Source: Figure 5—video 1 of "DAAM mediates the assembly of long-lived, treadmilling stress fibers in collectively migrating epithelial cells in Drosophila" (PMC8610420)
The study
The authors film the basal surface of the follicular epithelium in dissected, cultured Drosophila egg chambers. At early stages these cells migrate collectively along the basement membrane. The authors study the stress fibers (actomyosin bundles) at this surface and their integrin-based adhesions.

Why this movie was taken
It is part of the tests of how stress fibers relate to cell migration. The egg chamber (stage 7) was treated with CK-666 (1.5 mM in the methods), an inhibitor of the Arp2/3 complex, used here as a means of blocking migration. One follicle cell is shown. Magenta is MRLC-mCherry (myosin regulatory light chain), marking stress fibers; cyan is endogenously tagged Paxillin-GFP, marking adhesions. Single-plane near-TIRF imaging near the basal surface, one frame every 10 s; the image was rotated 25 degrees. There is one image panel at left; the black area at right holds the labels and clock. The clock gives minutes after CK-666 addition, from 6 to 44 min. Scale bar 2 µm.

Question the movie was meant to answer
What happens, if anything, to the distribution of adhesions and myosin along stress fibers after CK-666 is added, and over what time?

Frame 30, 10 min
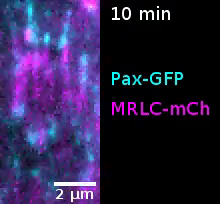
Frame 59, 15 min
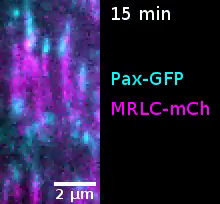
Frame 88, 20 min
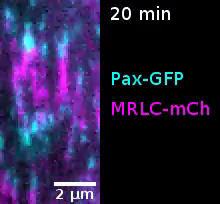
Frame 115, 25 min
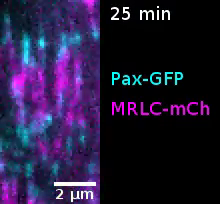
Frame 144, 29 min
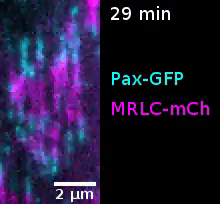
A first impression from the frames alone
Both fiber ends behave like a cell rear, and myosin withdraws faster than the adhesions. Frames: Paxillin and MRLC move toward the cell middle from both ends, and my notes put the adhesions at about half the myosin speed or less. Known (from my summary): in the paper's untreated movie, front and middle adhesions stay nearly fixed and rear ones slide. Inference: segregation comes from differential flow, with the actomyosin slipping past a dragging clutch, and not from myosin being kept out of adhesions in place. Slow drift or a non-drug cause is not excluded with one treated cell.

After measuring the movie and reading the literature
Myosin pulls in faster than adhesions follow
In one fly egg-chamber cell given a drug that blocks migration, the contractile fibres shorten from both ends and myosin moves inward faster than the adhesions, a gap larger than in the two untreated migrating cells measured.

Two tests this claim needs cannot be run here: a DMSO or second CK-666 cell, and an actin or basement-membrane marker to separate slip from turnover. What follows describes one treated cell.

In that cell the stress-fibre array shortens from both ends. I measured local motion of myosin and Paxillin separately, after showing that imposed speeds were recovered in both channels. Myosin converges along the fibres at about 0.045 to 0.05 per min, Paxillin at 0.027 falling to 0.015. There is almost no matching motion across the fibres and the two ends move oppositely, so drift or focus change is unlikely.

Myosin is faster than Paxillin in 17 of 18 strip-and-half-movie units. The size is less certain. Paxillin runs at 0.67 of myosin speed at the top and 0.48 at the bottom, and the whole-array ratio ranges from 0.49 to 0.69 with the time step. The average hides variety: of ten tracked pairs, myosin was faster in six, equal in one, and slower in three. Some adhesions stay fixed as a myosin streak leaves; others move fully.

The statement that both ends behave like a rear is not supported. In one untreated cell, rear adhesions nearly keep pace with myosin, while at its front both creep rearward and myosin is faster. The treated bottom end, presumably the former front, is closer to that front. A second untreated cell does not show the front gap, so this comparison is thin.

Untreated cells also contract along their fibres, in two of two cells, at 0.022 and 0.017 per min, with Paxillin at about 0.9 of myosin. Thus convergence itself does not need the drug, while the larger gap was seen only in the treated cell. That difference could reflect the drug, the cell, or the different Paxillin transgenes.

The best reading is continuing contraction on adhesions of unequal grip, seen once front growth stops. Contraction and slip are inferences; myosin turnover or Paxillin exchange could produce part of the gap.

The source paper already reports end adhesions, central myosin and contraction from both ends, and that new adhesions are pulled slightly rearward. Figures 5 and 4 show stills and untreated kymographs, without comparing speeds. Elsewhere, Arp2/3 inhibition makes adhesion plaques move (PMC4072770) and actin outruns sliding adhesions by 1.1 to 1.4 times (PMC8007706). What remains new is one measured speed gap in one treated follicle cell.

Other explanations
1. Drift or focus change: both backgrounds fall, but motion is opposite at the two ends, axial only, and carried by texture. About 3%.
2. Turnover: myosin lost near adhesions and assembled centrally, without filament slip. For: MRLC is not a fiducial. Against: continuous diagonal streaks. About 20% as main cause; untested.
3. Paxillin exchange or adhesion growth makes Pax features lag. For: end adhesions grow (paper). Against: some Pax features move as fast as or faster than myosin. About 20% contribution; untested.
4. No drug effect beyond loss of front growth; same contraction as untreated cells. For: 2 of 2 untreated cells contract axially; the paper notes slowing on slides after an hour. Against: treated MRLC strain about twice as large and Pax/MRLC 0.49-0.69 vs 0.90-0.91. One cell against two, endogenous Pax-GFP against UAS-Pax-GFP, no DMSO movie. About 40%. Overexpressed Paxillin could itself change adhesion grip.
The rivals overlap and do not sum to one.

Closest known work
Nearest: PMC8610420 (opened, source): same cells, contraction from both ends stated, rear adhesions slide. Left as new: only the measured gap between myosin and Paxillin in 1 treated cell.
PMC4072770 (opened in passages): Arp2/3 inhibition in cultured cells cuts nascent adhesions and makes plaques move grossly, read as reduced matrix coupling; no myosin speed, and translocation against treadmilling left open.
PMC8007706 (opened in passages): in fibroblasts actin flows 1.1-1.4 times as fast as integrin in sliding adhesions; integrin mutants, no migration block. Here myosin is about 1.4-2 times Paxillin.
PMC12642665 (opened in passages): preprint; adhesion sliding modelled as treadmilling with actin flow.
PMC11347286 (opened in passages): review of myosin and actin flow along stress fibres, limited by crosslinkers; other cell types.

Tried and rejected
"Rear-like at both ends": rejected as worded. "Half or less" as a general figure: rejected, depends on end and method. The first untreated flow run returned nothing and was redone in a faster form. Unpaired untreated strains gave a somewhat larger gap (cell A Pax/MRLC 0.024 vs 0.020, cell B 0.019 vs 0.014) than paired ones (0.90, 0.91); the paired are used. Untreated cell B's outermost front bin moves the other way, so its edge is poorly placed. Myosin half-max length and Pax peak separation gave no clean trend. Fig2-video2 (MRLC only) and fig4-video2 (rear adhesion only) were viewed, not measured. A new Pax cluster at the bottom at about 22 min does not contradict "new adhesions are never added", which the paper limits to after the transition.

